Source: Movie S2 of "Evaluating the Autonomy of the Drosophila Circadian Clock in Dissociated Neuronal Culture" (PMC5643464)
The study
The authors dissociate brains of third-instar Drosophila larvae, culture the neurons, and film fluorescent clock reporters in single clock neurons to test how far each cell's circadian clock can run outside the intact brain circuit.

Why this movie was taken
It follows PER-TDT, a reporter of the clock protein PERIOD (per promoter, two-thirds of the per coding sequence and per 3'-UTR, fused to red fluorescent tandem Tomato), in dissociated culture, apparently wild-type and without drug. Left: PER-TDT in magenta over a greyscale transmitted-light view of the culture. Right: 3D surface rendering of one clock neuron, coloured on a rainbow scale from blue (80761, low) to red (1404310, high), presumably summed reporter intensity. Confocal stacks (8 sections, 1.7 µm steps) every 3 h for 48 h, 17 frames, at 25°C in constant darkness after 2 days in culture. Scale bar 10 µm (right panel). The clock-neuron marker is not shown, and the neuron's subtype is not stated.

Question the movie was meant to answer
How does the PER reporter signal in an isolated clock neuron behave over two days, in level and in timing?

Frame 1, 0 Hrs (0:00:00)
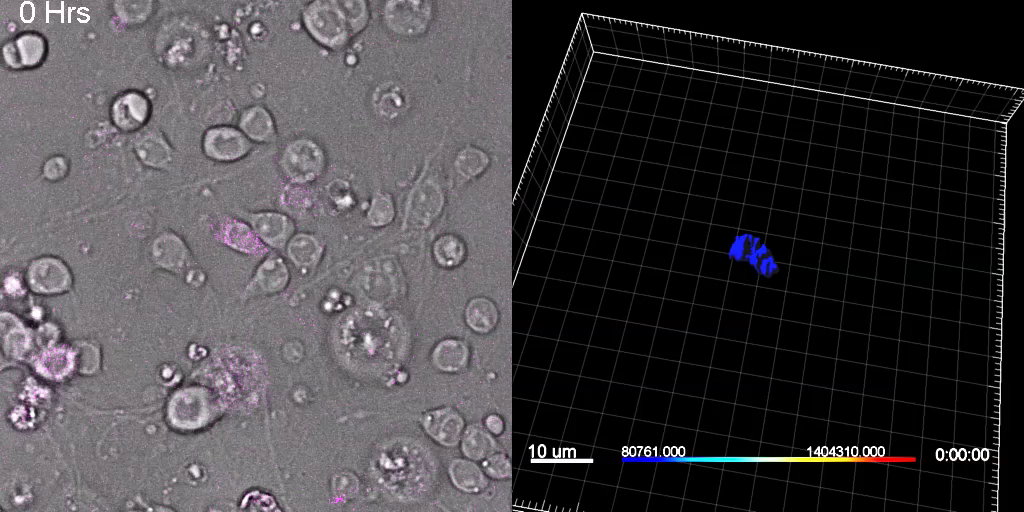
The filmed neuron should carry a self-timing loop. In fly clock neurons generally, CLOCK and CYCLE switch on *per* and *tim*. PER and TIM proteins build up in the cytoplasm over hours, enter the nucleus and shut down their own transcription, then are degraded so that the cycle restarts about every 24 h. In the intact brain, neighbours also adjust this loop, notably through the peptide PDF. Dissociation breaks that wiring, and constant darkness removes light-driven TIM breakdown as a timing cue, so the movie asks whether one neuron can still raise and lower PER by itself. PER-TDT reports the balance of *per*-driven synthesis and protein loss, probably with some lag for fluorophore maturation.

At the start, the neuron is in a low-PER state. Its rendered soma sits at the bottom of the intensity scale and is broken into patches, as expected when signal barely clears the detection threshold. The matching elongated cell, pressed against unlabelled neurons, carries faint, grainy reporter. This could be a trough or the early part of a rise; one time point cannot tell. Several granular cells and debris clumps also glow, probably in part from autofluorescence, so signal alone does not identify clock neurons. Thin processes crossing the dish suggest regrown neurites, so contact with other cells is not excluded.

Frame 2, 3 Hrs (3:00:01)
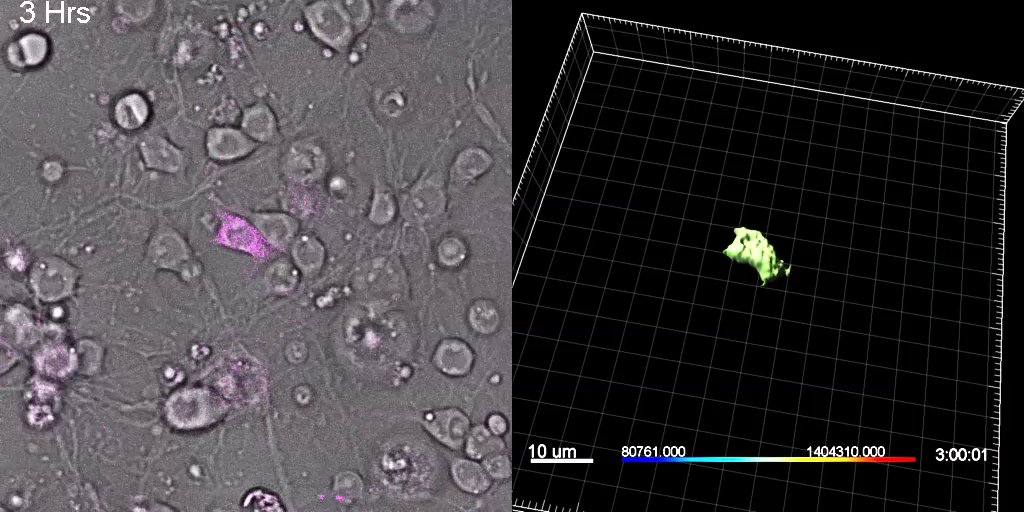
The neuron's PER-TDT signal rises steeply over these three hours, as expected if synthesis now outpaces degradation. Its rendered soma goes from patchy and bottom-of-scale to a nearly continuous body around mid-scale, and the reporter seen over the cell body roughly triples. If this is real accumulation, the first frame caught the neuron near its trough or early in its rise, with CLOCK/CYCLE probably driving *per* and repression still weak. The reporter is denser around a paler, rounded centre, probably the nucleus, than within it (centre about 0.8 of the rim), so the newly accumulated fusion looks mainly cytoplasmic, although no nuclear marker confirms this.

The size of the jump needs caution. The culture is now focused closer to the dish floor, so better sampling of the neuron could add signal, and the thresholded surface exaggerates gains from a faint start. However, other glowing cells and debris do not brighten comparably, which favours a change within this neuron.

The refocus also reveals a dense neurite mesh, most of it probably already there. The neuron is therefore removed from its brain circuit, but not clearly free of contacts.

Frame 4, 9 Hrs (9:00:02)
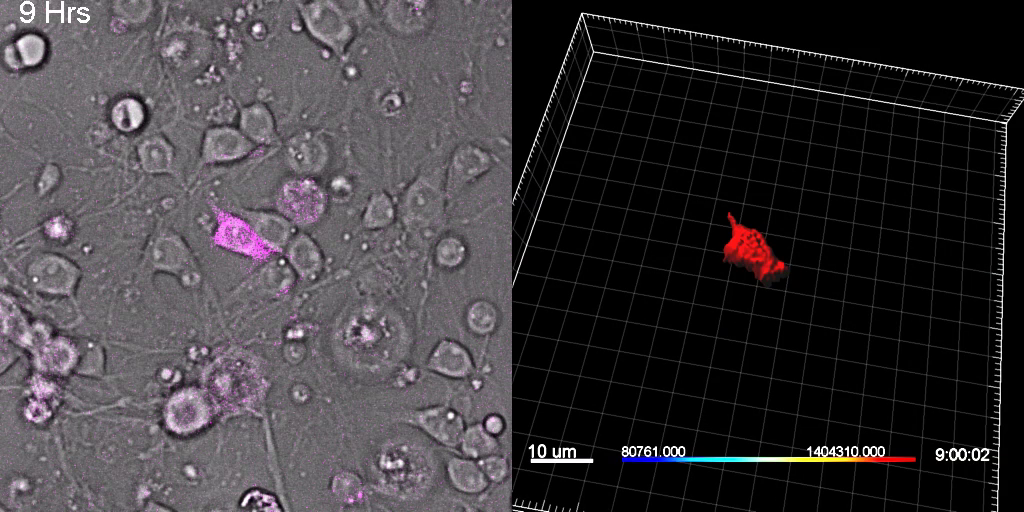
The neuron keeps accumulating PER-TDT, so synthesis still outpaces loss 9 h into filming. Its rendered soma climbs stepwise through 6 h to the top of the scale, with no dip. Because the culture stays near the same focal plane from 3 to 6 h while signal rises, refocusing is a weaker explanation for the increase. The peak cannot yet be placed.

Most reporter still appears cytoplasmic: at 6 and 9 h, as at 3 h, it is dense around a paler, rounded central zone, probably the nucleus, and extends into the tapered ends of the soma. In intact clock neurons, PER builds up in the cytoplasm before nuclear entry, so repression may still be weak. In fixed fly brains this fusion follows the same nuclear-cytoplasmic cycle as native PER (PMC5278502), which makes the pale centre a plausible sign of the accumulation phase, provided that entry works the same way in culture.

A nearby granular cell, ragged at 6 h and round at 9 h, also gains signal, roughly doubling from 3 h, while the debris clump does not. It could be another *per*-expressing cell, possibly glial, or an autofluorescent cell changing shape or coming into focus.

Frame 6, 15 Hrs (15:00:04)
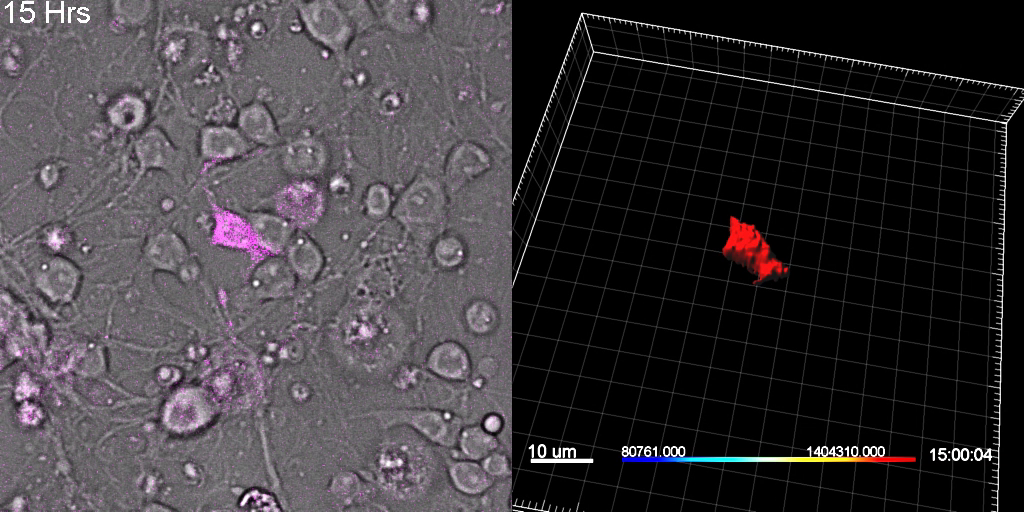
The neuron reaches its highest PER-TDT level at about 12 h and holds close to it at 15 h, so the steep rise has given way to a high phase in which synthesis and loss are probably near balance. Its rendered soma stays in the uniform top colour of the scale at 9, 12 and 15 h, but the reporter over the cell body rises a little further to 12 h and is about 7% lower at 15 h, a difference small enough for focus to contribute.

Reporter now covers the soma more evenly: its centre, about 0.8 of the rim at 9 h, matches the rim at 12 and 15 h, and the pale zone is no longer distinct. This could be PER-TDT entering the nucleus; in intact clock neurons, entry of native PER begins repression of *per*. Reporter lying above or below the nucleus would look the same, and the focal plane has shifted by 15 h, so entry remains a guess.

Reporter also appears along thin processes near the neuron, including a small swelling on a neurite. If these belong to it, PER-TDT probably spreads through its cytoplasm into neurites now in focus; new outgrowth is not shown.

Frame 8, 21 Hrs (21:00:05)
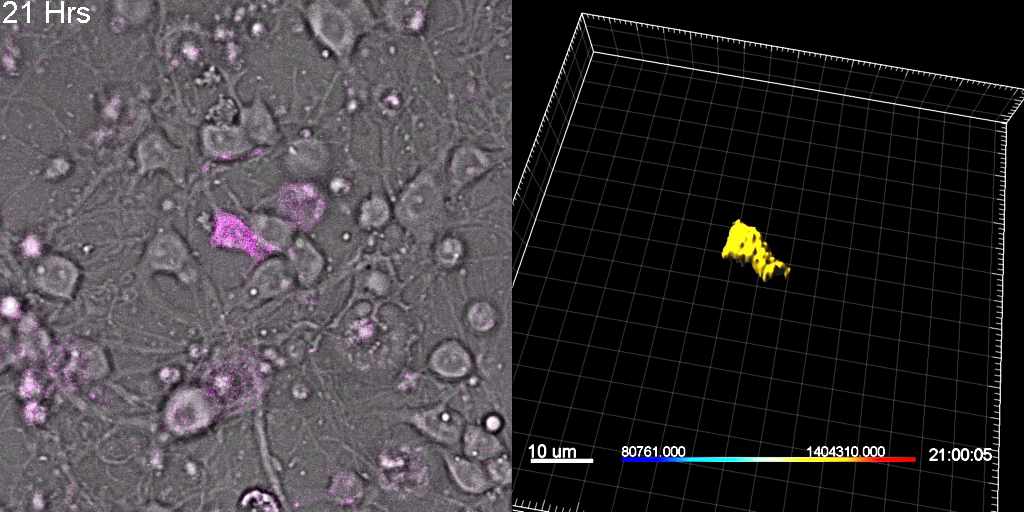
The neuron now loses PER-TDT clearly, so loss outpaces synthesis. The reporter over its cell body slips only slightly from 15 to 18 h, while the rendered soma is still at the top of the scale, then drops by about a fifth by 21 h as the render falls to the upper-middle. The decline from the 12 h maximum therefore began slowly and steepened after 18 h.

In intact clock neurons, nuclear PER represses CLOCK/CYCLE while phosphorylated PER goes to the proteasome; the same two processes could explain this fall. The fusion itself lacks the part of PER that inhibits CLOCK/CYCLE (PMC5278502), so it would follow repression by the cell's own PER rather than cause it. Nuclear entry remains unproven: the soma looks grainy, with no clear nuclear concentration, and its centre again seems somewhat paler at 18 h.

The focus shifts by 21 h, so one lower point is not yet a trend. The granular neighbour and debris keep much of their signal, which argues against general bleaching. A labelled swelling still lies on the nearby neurite at 18 h, but farther from the soma than at 15 h, so it either travelled along the process or is a different swelling; it is indistinct by 21 h.

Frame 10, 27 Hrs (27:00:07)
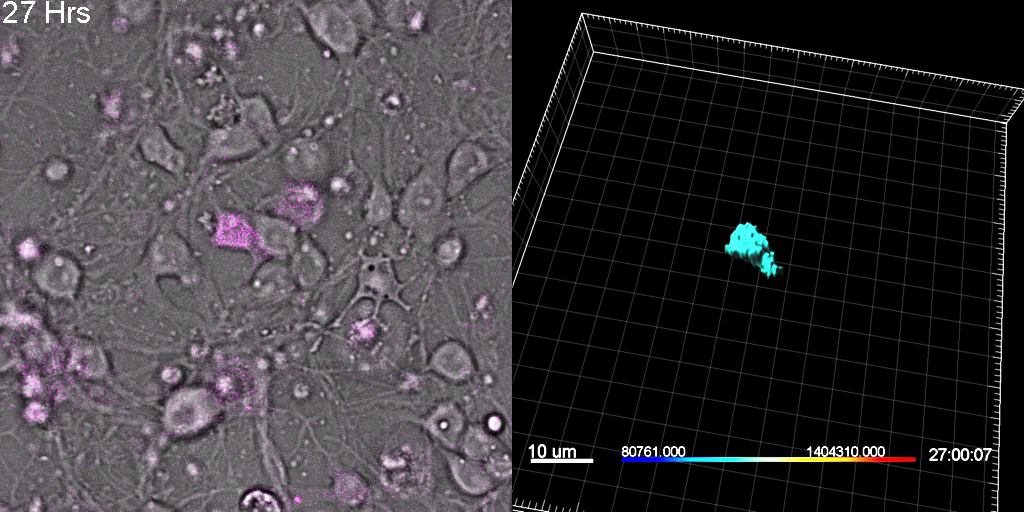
The neuron keeps clearing PER-TDT, so the decline is now a trend: its rendered soma steps from upper-middle at 21 h to about mid-scale at 24 h and below the middle at 27 h, when the reporter over the cell body is a little under half its 12 h maximum. The soma stays intact while the granular neighbour and debris remain labelled, arguing against cell death or general bleaching. Falling reporter probably reflects continued degradation with *per* transcription repressed, although neither is measured here. Reporter thins most visibly in the tapered end, where the shrinking surface reflects signal dropping below threshold rather than retraction. The soma remains grainy, with no clear nuclear concentration.

Timing is informative. A steady 24 h rhythm should return the cell at 24 h to its 0 h level, yet PER-TDT is then about three times that level and still about two and a half times it at 27 h. The cell may be running with a longer period, as clock neurons do in cultured larval brains (about 29 h on average; PMC5278502), or with a changing baseline, or the first stack may have undersampled it. The trough is not yet established, so a self-sustained cycle remains unproven until PER-TDT rises again.

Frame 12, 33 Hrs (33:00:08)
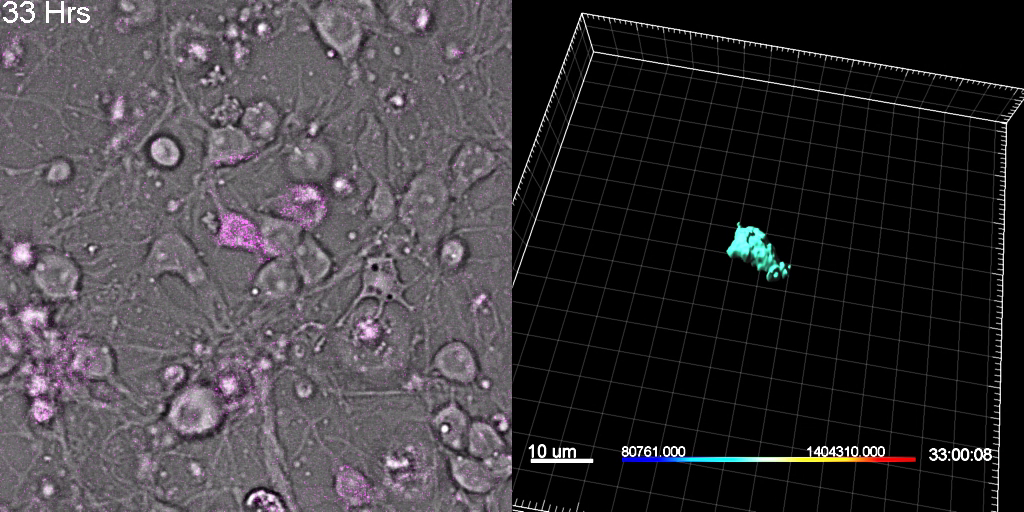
The neuron stops its net loss of PER-TDT, so synthesis and degradation are probably near balance in a low phase. After the steady fall from 18 to 27 h, its rendered soma rises slightly at 30 h and slips back partway by 33 h. That wobble is too small to call a new rise, but 27 h is the lowest point since the peak. Repression of CLOCK/CYCLE may be lifting as PER is cleared, though transcription is not measured.

The neuron does not repeat its first rise on a 24 h schedule: it was at the top of the scale at 9 h, but is only lower-middle at 33 h. A longer period, damping, or a first rise inflated by sampling or recovery in culture could explain this.

Its tapered end carries patchy reporter farther out at 33 h, perhaps through refocusing. A nearby unlabelled cell rounds up by 30 h, possibly losing adhesion, while the filmed neuron keeps its shape.

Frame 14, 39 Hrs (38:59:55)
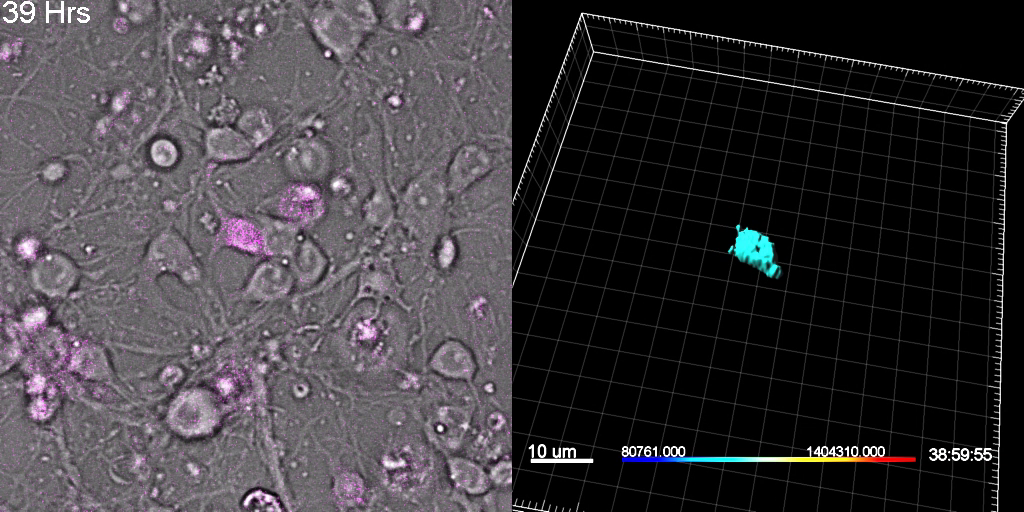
The neuron stays in its low-PER phase: its rendered soma slips a little further between 33 and 36 h, then holds at 39 h. The small bump at 30 h was therefore not the start of a second rise. Loss slightly outpaced synthesis, then the two probably came close to balance, at a little over 40% of the 12 h maximum. Either *per* remains largely repressed, or new synthesis only matches degradation; neither is measured here.

The timing now weighs more strongly against a steady 24 h cycle. The cell was at the top of the scale at 15 h but is at its lowest level since the peak at 39 h, still more than twice the 0 h signal. A much longer period, damping, or an atypical first rise during culture all remain possible.

Residual PER-TDT is now slightly denser toward the middle of the soma than toward its rim (roughly 1.1- to 1.2-fold), the reverse of the pale centre at 9 h. Nuclear reporter could produce this, but so could a thicker middle of the cell, and no sharp nuclear outline appears. The surface is more compact and loses its patchy far tip, probably through thresholding and a focus shift, since the soma keeps its shape. The granular neighbour stays labelled, so bleaching still explains the low level poorly.

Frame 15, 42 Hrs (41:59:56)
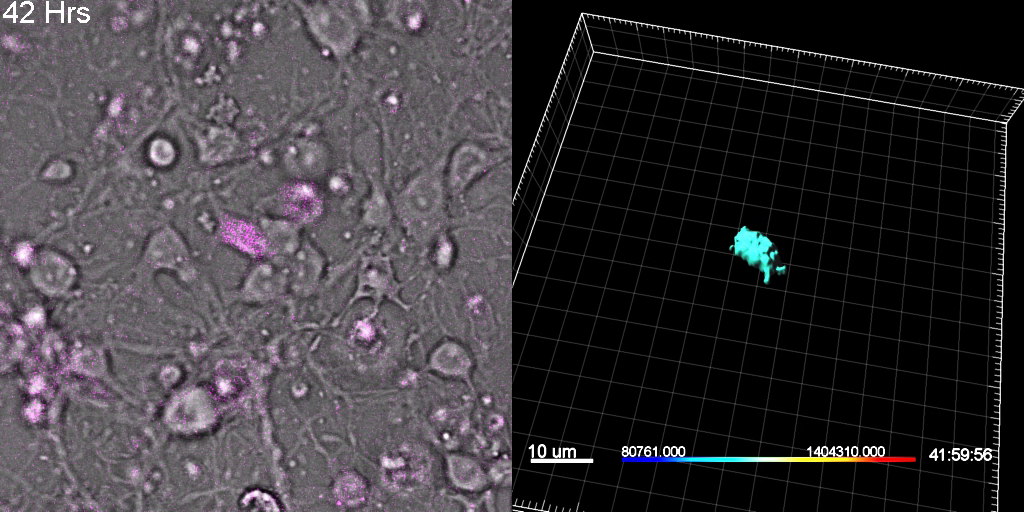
The neuron remains in its low-PER phase, with synthesis and loss still nearly matched. Its rendered soma is at most slightly higher than at 39 h, a change no larger than the 30 h bump that faded, so a second rise cannot be claimed. A small upturn would fit early relief of *per* repression, but the focus has also shifted and could account for it.

The low phase has now lasted about 15 h, with the reporter almost as high at 42 h as at 27 h, whereas the first rise took only 9 to 12 h. At 18 h the cell was at the top of the scale; 24 h later it is still low. A longer period like the roughly 29 h average of clock neurons in cultured larval brains (PMC5278502) would place a second peak near 41 h, and none is seen. Damping, or a delay longer than that, therefore fits better than a steady circadian cycle. The plateau also lies well above the 0 h level.

PER-TDT still fills the soma, at most slightly denser toward its middle, without a distinct labelled nucleus. An unlabelled neighbour turns granular and loses its smooth outline, perhaps degenerating or defocused, while the filmed neuron stays intact.

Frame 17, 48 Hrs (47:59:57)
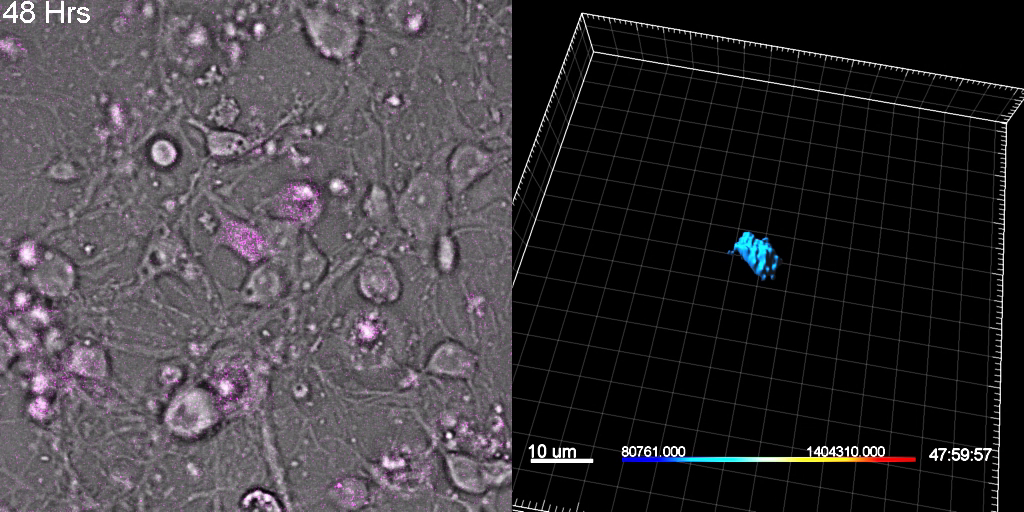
The neuron loses PER-TDT again, ending a low phase that had been nearly level since 27 h. Its rendered soma steps down at 45 h and again at 48 h, to its lowest level since the peak, and the reporter over the cell body falls by about 30% in these six hours, yet stays above 0 h. In proportion, this second loss is almost as fast as the main fall, so degradation probably outpaces synthesis again. The slight upturn at 42 h was therefore not the start of a second rise, and the 39 h level was not the trough.

Over two days, this neuron shows one fast rise to a maximum near 12 h, a high phase from about 9 to 18 h, a fall to 27 h, a long low plateau and a final drop. That shows PER can rise and fall strongly outside the brain, but not a repeating circadian rhythm. In other work, dissociated clock neurons likewise showed no rhythm in a CLOCK/CYCLE transcription reporter, which rose steadily instead (PMC5278502). Missing network support such as PDF could explain weak cycling, but so could culture stress or slow reporter turnover; one cell cannot separate these.

The soma stays intact and the granular neighbour keeps its label, so death or general bleaching explains the decline poorly. Nearby unlabelled cells shrink, turn spiky or become vacuolated in well-focused views at 45 and 48 h, so local remodelling or degeneration is probably real.

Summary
In fly clock neurons generally, CLOCK/CYCLE drives *per*; PER accumulates, enters the nucleus with TIM, represses its own transcription and is degraded. PER-TDT reports the balance of reporter synthesis and loss in one dissociated neuron; it lacks PER's CLOCK/CYCLE inhibition domain (PMC5278502), so it follows the loop rather than closing it. This neuron began low at 0 h, when its rendered soma was patchy and at the bottom of the scale. Synthesis then outpaced loss, with reporter mostly around a paler central zone, probably the nucleus, from 3 to 9 h. The signal reached the top of the scale by 9 h and its maximum near 12 h, then slipped by about a tenth to 18 h. Loss dominated from 18 to 27 h, taking the reporter to a little under half its maximum. A nearly level low phase followed to 42 h, with small upturns at 30 and 42 h that did not last, and then a further loss of about 30%. At 48 h the signal was the lowest since the peak, yet above 0 h. The soma stayed intact throughout, and nuclear entry was never demonstrated.

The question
The movie answers partly. In level, this neuron's PER-TDT rises strongly and falls again outside the brain (0, 12 and 27 h). In timing, it completes one asymmetric excursion: up within 9 to 12 h, high until about 18 h, down by 27 h, level to 42 h, then down again. It does not repeat a 24 h cycle: it is high at 15 h but low at 39 h. Nor does it repeat the roughly 29 h cycle of clock neurons in cultured larval brains (PMC5278502), which would bring a second peak near 41 h. Damping, a longer or irregular period, or a single response to culture all fit. Focus changes make the 0 h level less certain. One neuron of unknown subtype, with possible contacts, cannot establish how autonomous clocks are.

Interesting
The reporter's distribution shifts with time: the centre of the soma is about 0.8 of the rim at 3 to 9 h, roughly equal to it for much of 12 to 33 h, and 1.1 to 1.2 times it at 36 to 42 h. In fixed brains PER-TDT follows the same nuclear-cytoplasmic cycle as native PER (PMC5278502), so gradual or incomplete nuclear entry in culture is one reading. Changes in cell thickness or focus are another. Confidence is low. A nuclear marker, with native PER and TIM staining at matched times, would test this.

The granular neighbour brightens by 9 h, then stays labelled to 48 h while the neuron fades. It could be a *per*-expressing cell, perhaps glial, with slow PER turnover, or simply autofluorescent. I am confident of the difference, not the identity. Repo staining and reporter-free cultures would separate these.

Some unlabelled neighbours round up, shrink or become vacuolated or branched by 48 h, while the filmed neuron keeps its shape. Local degeneration could stress its clock and weaken cycling; remodelling could look similar. Confidence that the cells change is moderate, but low for any effect on the clock. A viability dye, compared with reporter rhythms across many neurons, would test it.

